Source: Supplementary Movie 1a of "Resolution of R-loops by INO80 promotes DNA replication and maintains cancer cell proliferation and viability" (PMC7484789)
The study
The authors ask how human cancer cells deal with R-loops (RNA:DNA hybrid structures formed during transcription) and whether INO80 has a part in this. One assay artificially tethers proteins to a single genomic site and follows R-loops there in living cells.

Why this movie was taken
It is the control without tethered INO80. U2OS cells carrying a 256x LacO tandem array were co-transfected with LacI-eGFP (green; LacI binds LacO, so it marks the array) and RBD-DsRed (red; the hybrid-binding domain of RNase H1 fused to DsRed, used as a live R-loop reporter). Green and red are shown merged in one panel; Movie 1b shows the red alone. Imaging began 24 h after transfection, with Z stacks every 6 min. The experiment ran about 25 h; the file has 65 frames, so it probably covers only part of it. No clock or scale bar is visible in the frames supplied.

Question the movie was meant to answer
In a living cell with LacI-eGFP alone, how does the R-loop reporter signal at the LacO array behave over time?

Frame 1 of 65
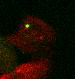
The system is a U2OS cancer cell whose genome carries 256 tandem lac operators at one site. LacI-eGFP binds them tightly and gathers many copies at that locus, so the cell in the upper part of the field shows a single compact focus. R-loops form when nascent RNA re-anneals to its template strand behind the polymerase and displaces the other DNA strand. Cells limit them by degrading the RNA with RNase H or unwinding the hybrid with helicases. The RNase H1 hybrid-binding domain in RBD-DsRed should collect where hybrids persist. A repetitive array crowded with bound LacI may itself favour hybrids, for instance by hindering polymerases or replication forks, though this frame cannot test that. Without tethered INO80, the movie asks how the locus's own hybrid load behaves.

At the start, the array carries some DsRed as well as eGFP, suggesting that hybrids may already be present. The DsRed-only companion movie shows only a weak, grainy spot there, so the merged view exaggerates it; optical bleed-through of eGFP could still add to it. Elsewhere in this cell RBD-DsRed is weak and diffuse apart from one small second spot, probably an unbound pool plus nucleolar hybrids or aggregated DsRed. The neighbour below expresses far more reporter but shows no clear array focus, and a third cell at the edge is a dim haze of both proteins, as uneven transient transfection would produce. Reporter brightness therefore cannot be compared between cells as R-loop load.

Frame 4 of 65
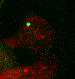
The array stays intact and appears to hold its hybrid signal over these three frames, about 18 min if every stack is shown. LacI-eGFP remains one compact focus because repressors that unbind are replaced across 256 operators, and the locus moves only slightly, as expected for constrained chromatin in a shifting cell. The mixed eGFP and DsRed signal varies no more than frame-to-frame flicker, so I see neither accumulation nor clearance. In other U2OS cells, blocking transcription removes about half of the R-loop foci within an hour (PMC10639055); if this signal is genuine, hybrids are probably being renewed or stabilised, perhaps partly by the bound reporter itself.

The small second DsRed spot away from the array recurs in this cell, so it is a real structure, possibly nucleolar hybrids or aggregated DsRed. The neighbour's bright reporter region contracts to a smaller spot and its flank dims, probably through cell reshaping or focus drift, since DsRed is too stable to be degraded this fast.

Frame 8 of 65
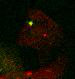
The array still shows no sustained gain or loss of hybrids over about 24 min, if every stack is shown. LacI-eGFP stays in one compact focus, so the operators remain occupied. The focus looks more eGFP-dominated for about three frames and then mixed again, but the DsRed-only companion shows nearly level reporter through those frames. The apparent dip therefore comes mainly from how the two signals merge, not from R-loops being resolved and re-formed.

The cell itself is changing shape: it draws in its side process stepwise, probably by actomyosin contraction as adhesions release. RBD-DsRed fills that process, so some of the diffuse pool is probably cytoplasmic and cannot report nuclear R-loops. The second DsRed spot becomes more distinct and moves with the array at nearly constant separation. That fits a shared nucleus, though a carried cytoplasmic aggregate remains possible.

The neighbour's bright region spreads and tightens again, so its earlier contraction was not a lasting change.

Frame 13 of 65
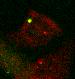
The LacO array gains RBD-DsRed late in this interval. LacI-eGFP stays in one compact focus and the merged tint wavers, but in the DsRed-only companion the array's reporter rises in the last two frames, to roughly 40% more above its surroundings than in the preceding half hour. The rest of the cell interior barely changes, so a local gain of hybrids is possible. The second DsRed spot brightens slightly as well, so better focus may contribute, and two frames are too few to call a lasting build-up.

The host cell changes from a rounded to an angular outline. It extends a pointed process on the side away from the array, partly withdraws it, and spreads on the opposite side, probably by actin protrusion and adhesion turnover. Array and second DsRed spot still keep nearly the same separation, again compatible with one nucleus.

The neighbour advances toward this cell, carrying its bright DsRed body with it. This body now looks like a persistent compact structure rather than the spreading region I described. With no LacI-eGFP focus there, it shows that DsRed can concentrate away from an array, perhaps as an aggregate, so a DsRed spot alone does not prove R-loops.

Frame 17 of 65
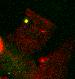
The LacO array keeps the higher reporter level it reached in the last interval. LacI-eGFP holds one compact focus, and the DsRed-only companion shows a strong spot throughout, slightly brightest in the last two frames. The surrounding cell does not brighten with it over about 24 min (if every stack is shown), so expression of more reporter is a poor explanation. More hybrids, or better retention of them, would produce this; a lasting focus shift toward the locus would too.

The host cell withdraws its pointed process on the side away from the array, and its side toward the neighbours becomes fuller and rounder. Array and second DsRed spot shift together at nearly unchanged separation, so they probably ride in the same moving cell body. That spot stretches, nearly fades, then returns, while fainter DsRed spots appear nearby; focus change or mobile aggregates explain this as well as hybrid turnover.

The neighbour's compact DsRed body elongates and ends two-lobed, so it is deformable or a cluster. A very bright structure enters beside the host, probably a strongly expressing cell moving in; its brightness says nothing about R-loops.

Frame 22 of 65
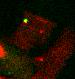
The LacO array holds a steady reporter load, now roughly two hours into the movie if every stack is shown. LacI-eGFP stays compact. The merged focus looks more eGFP-dominated at the second frame and again at the end, but the DsRed-only companion stays nearly level across the interval. The higher level reached about an hour earlier has therefore persisted, and the tint changes come mainly from a brighter or sharper eGFP focus. Formation of hybrids balancing removal would give this, as would stable hybrids.

The host cell draws in its rounded lower side and sends a short process toward the very bright structure, probably redistributing adhesions as it moves. The array and second DsRed spot barely shift, so the edge remodels without much displacing the cell's interior. The neighbour spreads a broad lobe alongside the host. Its DsRed body rounds up, then elongates again, so its two-lobed form was not a lasting split.

The dim eGFP and DsRed haze beside the very bright structure has been there since the first frame, before that structure arrived, so it is probably a separate cell. It has no strong array focus, only a tiny eGFP speck without matching DsRed, whose identity is unclear.

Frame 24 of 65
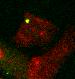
The LacO array keeps its raised reporter level. The merged focus turns from eGFP-dominated at its rim to evenly mixed, while LacI-eGFP stays in one compact focus, and the DsRed-only companion shows the reporter at or just above its recent level. The locus therefore looks maintained around a plateau. Surrounding DsRed rises too in the second step, so most of the change in tint need not mean new R-loops. The array and second DsRed spot shift slightly at nearly the same separation, still compatible with one nucleus.

The host cell briefly pushes out a point on the side away from the array, then rounds that edge. It also withdraws its process toward the very bright structure, which itself shrinks toward the field edge, probably as its cell moves away or leaves focus.

The neighbour's compact DsRed body holds its shape for one frame, then becomes broad and diffuse as the surrounding cytoplasm brightens. The cell thickening or changing focus there is likelier than an aggregate dissolving within minutes.

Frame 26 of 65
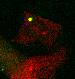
The LacO array keeps its hybrid signal: the mixed eGFP and DsRed tint holds across these two steps, about 12 min if every stack is shown, and the focus ends slightly fuller while LacI-eGFP stays compact. The DsRed-only companion is equally steady, which fits R-loops being maintained or renewed at the plateau. Saturation or sharper focus would also enlarge and even out the spot, so I would not call this further accumulation.

The host cell extends an angular corner away from the array, probably by actin protrusion. Array and second DsRed spot drift the same way at nearly constant separation. That spot stretches along the border of a rounded DsRed-poor area, possibly a nucleolus, vacuole or other region that excludes the reporter, though the image is too coarse to identify it.

The neighbour quickly withdraws the long lobe beside the host, and its bright DsRed region spreads toward the hazy cell, probably as contraction shifts cytoplasm. The very bright structure has now left view.

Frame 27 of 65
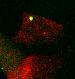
The LacO array keeps its hybrid signal through this step, probably about 6 min. LacI-eGFP and DsRed remain mixed in one compact focus. The focus is slightly smaller, so the fullness in my last note did not build into accumulation, and a focus shift explains the change as easily as a few lost R-loops.

The host cell draws in its edge facing the neighbour, widening the gap between them, probably as adhesions release and actomyosin pulls the margin inward. Its array and second DsRed spot stay at roughly the same separation, so the retraction barely disturbs their arrangement. That spot changes from a streak to a compact point, more like reorientation or refocusing than hybrid loss.

The neighbour's lobe beside the host dims and recedes further, so its withdrawal was not complete in my last note. Its bright DsRed is now concentrated on the side toward the hazy cell, probably because cytoplasm shifted or the flank thinned; the abrupt straight border is a compression effect, not a membrane.

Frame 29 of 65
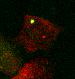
The LacO array keeps both LacI-eGFP and DsRed signal over these two steps, about 12 min if every stack is shown. Its tint ends slightly more toward eGFP, but that is no larger than earlier wavering, so hybrids show neither clearance nor build-up.

The host cell now moves as a body toward the neighbour. It first stretches with pointed ends on both flanks, then shortens the one toward the hazy cell and pushes a rounded lobe into the gap, reversing the retraction in my last note. Array and second DsRed spot travel the same way at nearly unchanged separation, so the cell interior is carried along this time, probably by actomyosin-driven translocation. The second spot becomes fuller, as refocusing or reporter gathering could do.

The neighbour's bright DsRed region narrows, then broadens as its leading margin recedes, keeping the two cells apart. Its dim flank also shrinks, probably through continued retraction, although thinning would look similar.

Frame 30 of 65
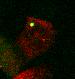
The LacO array keeps its LacI-eGFP and mixed DsRed signal through this step, probably about 6 min. eGFP is somewhat stronger at the rim of the focus, again within the earlier wavering, so the locus gives no evidence that hybrids are being cleared or accumulating.

The host cell continues toward the neighbour. It withdraws the pointed flank away from the hazy cell, becomes rounder, and pushes its lower lobe further into the gap, probably by actin protrusion at the front with contraction at the side. Array and second DsRed spot travel the same way at almost unchanged separation, so the interior is carried along again. The second spot loses the fullness I noted last time and becomes small and faint, more probably by leaving focus than by hybrid loss.

The neighbour's margin recedes by a similar amount, keeping the cells apart. Stage drift could contribute to this shared shift, but the hazy cell barely follows, which favours real cell movement.

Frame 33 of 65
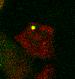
The LacO array holds a strong reporter signal over these three steps, about 18 min if every stack is shown. The merged tint wavers, most mixed at the second step, but the DsRed-only companion is high in all three frames and lowest at that step. The tint is therefore a poor guide here; the reporter itself is at the upper end of its range, with LacI-eGFP in one compact focus. This fits a maintained hybrid load rather than clearance.

The host cell shortens as it moves. Its trailing edge beside the array draws in while its lower front advances little and shifts away from the hazy cell, probably through rear contraction with new adhesions on that flank. The array and second DsRed spot are carried along at similar separation. That spot broadens and then blends into grainy DsRed, more like reporter spread or focus change than hybrid loss.

DsRed becomes more even around several reporter-poor areas and a central patch. The patch could be a nucleolus, since a sensor built from RNase H1's binding domain also labels nucleoli in other U2OS cells (PMC10639055), but the nuclear border is not resolved.

The neighbour's brightest region leaves view as its margin re-forms a pointed lobe toward the host. At the last step another cell positive for both proteins edges into the field beyond the host's array side.

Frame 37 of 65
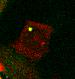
The LacO array keeps its hybrid signal over these four steps, about 24 min if every stack is shown. LacI-eGFP stays in one compact focus still mixed with DsRed. Its core pales for two frames and then recovers, as saturation would cause, so I read neither R-loop clearance nor build-up.

The second DsRed spot stands out again and persists at almost the same distance from the array. Its blending in my last note was therefore probably a focus change, and not hybrid loss. DsRed is now stronger around much of the host's periphery than in its interior, where the central patch sharpens. A nucleus with a nucleolus inside cytoplasmic reporter would look like this, but the border remains unresolved.

The host cell withdraws its lower flank away from the hazy cell and spreads toward that cell, reversing its earlier shift, probably through contraction on one side and actin protrusion on the other. The neighbour's lobe recedes almost out of view, while a strongly DsRed-positive structure enters beside the hazy cell, perhaps the bright cell returning.

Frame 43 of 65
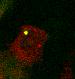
The LacO array still holds its hybrid signal after six more steps, about 36 min if every stack is shown, and its DsRed share ends slightly higher. LacI-eGFP stays in one compact focus, but for three frames eGFP dominates one side and a pale mixed signal the other before they merge again. Hybrids could occupy only part of the array, but locus movement between the two exposures or colour compression is likelier. The late DsRed gain is too brief to call R-loop build-up.

The host cell changes from angular to rounded as it shifts toward the hazy cell. It pushes out a process there, broadens it and then partly withdraws it, while its opposite corner rounds up and a notch forms beside the second DsRed spot. That spot keeps its distance from the array, so both are still carried together. The central DsRed patch blends into the grainy interior, which weakens my nucleolus reading.

The neighbour extends a dim lobe back into view, and the strongly DsRed-positive structure leaves.

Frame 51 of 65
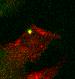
The LacO array loses part of its reporter in the second half of these eight steps, about 48 min if every stack is shown. LacI-eGFP stays in one compact focus. In the DsRed-only companion the array peaks at the third step, drops by the next and sinks gradually to about half that excess over its surroundings, then partly recovers in the last frame. Some hybrids may have been resolved. The host's own DsRed dims briefly as the drop begins but is brighter than before when the array is weakest, so overall dimming cannot explain all of it; a local focus shift as the cell flattens still could. The partial recovery means it is not yet clearance.

The host cell polarises from a rounded to an elongated shape, extending a point on each flank, probably by actin protrusion, and filling in the earlier notch. Its margin beside the array draws in, leaving the locus near the visible edge. Array and second DsRed spot keep their separation but rotate slightly together, as a turning nucleus would do.

The central DsRed patch reappears briefly, then blends away again. The neighbour's bright DsRed body returns as its lobe broadens toward the host.

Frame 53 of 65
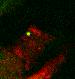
The LacO array loses most of its distinct DsRed spot. In the DsRed-only companion the reporter's excess over its surroundings falls by about half in the first of these two steps and stays low in the second, when no clear spot stands out. LacI-eGFP remains a single focus but also weakens, by nearly a fifth in all. Loss of hybrids would lower the reporter, but not the repressor, so a focus shift or movement of the locus in depth probably contributes. The rest of the host interior dims only slightly and the neighbour brightens, which argues against bleaching across the field. This is the deepest drop so far, but two frames do not establish R-loop clearance.

The host cell loses its broad lower body and its far flank shortens. Narrow processes remain, one reaching down between the hazy cell and the neighbour, probably because actomyosin pulls the margin in while a few adhesions hold. Array and second DsRed spot move together at nearly constant separation, although the spot shrinks.

The neighbour's dim lobe becomes a sharper, DsRed-filled process alongside the host, probably through protrusion and inflow of cytoplasm.

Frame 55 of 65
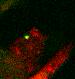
The LacO array stays reporter-poor through these two steps. The merged focus looks mixed again in the first, but the DsRed-only companion shows only a slight recovery, still clearly below the level before the drop. The low state has therefore lasted about four frames, or roughly 24 min if every stack is shown. Some hybrids may have been removed, but LacI-eGFP also remains weaker in the first step, so a locus partly out of focus is as likely. In the second step eGFP dominates one side of the focus and a pale mixed signal the other; movement between the two exposures or colour compression is likelier than hybrids on only part of the array, as the locus is shifting.

The host cell shortens its pointed flank away from the hazy cell, while dim RBD-DsRed again fills its lower body. That body had therefore probably thinned or left focus rather than being lost, as I wrote. Array and second DsRed spot move together toward the neighbour at nearly constant separation, and the spot fades slightly.

The neighbour's process lengthens and broadens alongside the host, probably through actin-driven protrusion with cytoplasm flowing in. Its compact DsRed body stands out again at the base.

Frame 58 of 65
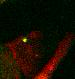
The LacO array recovers its reporter, about 18 min on if every stack is shown. In the DsRed-only companion the array is still at its lowest in the first step, then regains a clear spot in the next two, ending near its level before the drop. The low state lasted about five frames, so it was not lasting R-loop clearance. LacI-eGFP is at its weakest just as the reporter returns, and RBD-DsRed dims on the host's far flank, so neither eGFP bleed-through nor brighter surroundings explains the rise. Renewed hybrids could, but so could the two signals coming into focus at different moments. The one-sided split was transient, as movement between exposures would produce.

The host cell becomes wedge-shaped, with DsRed concentrated along its side facing the hazy cell, probably where that margin thickens or contracts. Array and second DsRed spot shift together at nearly constant separation; the spot brightens, then shrinks to a point.

The neighbour's process lengthens further but narrows, probably as its flanks contract behind an advancing tip, and its compact DsRed body stands out less.

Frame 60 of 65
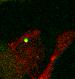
The LacO array keeps its recovered reporter in the first step and loses some in the second, about 12 min in all if every stack is shown. The merged focus goes from evenly mixed to a pale core and then mostly eGFP, but the DsRed-only companion rises slightly before it falls by about a fifth. LacI-eGFP brightens and becomes rounder at the same time, which exaggerates the shift toward eGFP. Some hybrids may have been resolved, and DsRed strengthens along the cell margin beside the array, so general dimming is a poor explanation. A clear DsRed spot remains, and earlier dips recovered, so this is not clearance.

The host cell's DsRed-rich side facing the hazy cell fades as reporter forms a band along the margin by the array, probably as cytoplasm shifts. The second spot gains a brief halo, then fades to a point, at similar distance from the array.

The neighbour's process narrows behind a broadening tip, as contraction behind a spreading front would produce. Its compact DsRed body stands out again and then moves tipward, so its earlier blurring was not dispersal.

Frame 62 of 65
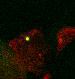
The LacO array regains DsRed share in the first step and keeps it in the second, about 12 min in all if every stack is shown. The dip in my last note was therefore not lasting R-loop clearance. LacI-eGFP stays in one compact, slightly smaller focus. RBD-DsRed meanwhile fades in the band beside the array, so brighter surroundings do not explain the recovery; renewed hybrids or a focus shift could. Array and second DsRed spot move together at nearly unchanged separation.

The neighbour changes most. The neck of its process thins to a thread, then disappears from view, leaving a DsRed-filled front part and a shrinking stump behind. The compact DsRed body passes into the front part and elongates along its margin. What I called a process was probably the front of a migrating cell, now pulling its contents forward as actomyosin contraction draws out its tail. The neck may have snapped or become too thin to detect; two separating cells are also possible.

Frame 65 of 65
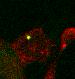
The LacO array ends the movie still holding reporter. LacI-eGFP stays in one compact focus mixed with DsRed; the core pales twice, and the DsRed-only companion dips in the first of these three frames and then recovers. Across all 65 frames, about 6.4 h if every stack is shown, the array's DsRed rose about one and a half fold above its surroundings after the first hour, held there for some three and a half hours, fell back for about half an hour and recovered. So I see no lasting R-loop clearance, and more reporter at the end than at the start. A hybrid load renewed or stabilised without tethered INO80 would look like this, but focus and some optical bleed-through are not excluded.

The host cell pulls up its lower margin into a concave edge and sends a faint point toward the neighbour's front part, probably by actomyosin tension between adhesions. The second DsRed spot fades, then returns within a broader patch at almost the same distance from the array.

The neighbour's compact DsRed body condenses and ends near the front part's tail. The stump lengthens again toward it, with no visible bridge. My forward-pulled, snapped-tail reading is therefore weaker; two separate cells now seem likelier.

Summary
In this U2OS cell, LacI-eGFP fills the LacO array and marks one genomic site, while RBD-DsRed collects where RNA:DNA hybrids persist. R-loops form as nascent RNA re-anneals to its template, and RNase H enzymes and helicases remove them. LacI-eGFP stays in one compact focus from frame 1 to frame 65, about 6.4 h if every 6-min stack is shown; if frames were skipped, the span is longer. The DsRed-only companion, which matches frame for frame, shows reporter at the array from the start. It is weak for the first hour, rises about one and a half fold above its surroundings from about frame 12 (1.1 h), and holds that plateau with fluctuations to about frame 46 (4.5 h). It then declines, is lowest in frames 52 to 56 (5.1 to 5.5 h) and recovers by frame 58, ending above its starting level. The host cell repeatedly protrudes, retracts and shifts, probably by actin assembly and actomyosin contraction, carrying the array along. The neighbour's process extends from about 5 h, and a DsRed-filled part appears separate by frame 62, although two cells may have been present.

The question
With LacI-eGFP alone, the reporter at the array persists, with an early modest gain, a plateau and one recovering dip, and no lasting clearance. Frames 1, 30, 53 and 65 sample the weak start, the plateau, the dip and the recovery; the tint of the merged focus is a poor guide, since its shift toward eGFP at frame 22 has no counterpart in DsRed alone. The cell interior stays level during the early gain, so rising expression is an unlikely cause. The dip comes with weaker LacI-eGFP, so focus or depth probably contributes. Bleed-through is unlikely to be the whole signal: in the companion movie with tethered LacI-eGFP-INO80E, the array's eGFP is nearly as bright but its DsRed excess is under a third of this one, if display settings match. The movie answers the question for one cell only. It cannot separate stable hybrids from balanced turnover, and LacI-bound arrays could attract reporter in other ways. RNase H1-sensitive signal, a bleed-through control and many cells would strengthen it. Nothing here shows what INO80 does; comparing one cell of each kind is only suggestive.

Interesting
First, a second DsRed spot keeps almost the same distance from the array (within about 4% typically) while their shared axis swings back and forth over roughly 25 degrees. It could be a nucleolar or other hybrid-rich site in a rotating nucleus, or a carried aggregate. I am fairly sure of the co-movement, unsure of its identity. A DNA dye, a nucleolar marker and hybrid-binding-dead RBD would test it.

Second, the neighbour holds a compact DsRed body without a visible array focus (frames 22, 65). It is probably an aggregate or vesicular DsRed, but nuclear hybrids are possible. Lysosome and nuclear markers, or a monomeric fluorophore, would decide.

Third, the array's reporter rises within about an hour and later dips for about half an hour, while the array stays one focus and I see no division. Passage of replication or a burst of transcription through the array might change its hybrid load on this scale. Confidence is low, because focus could mimic it and sister foci may be unresolved. A PCNA reporter and a nascent-RNA label at higher resolution would test this.

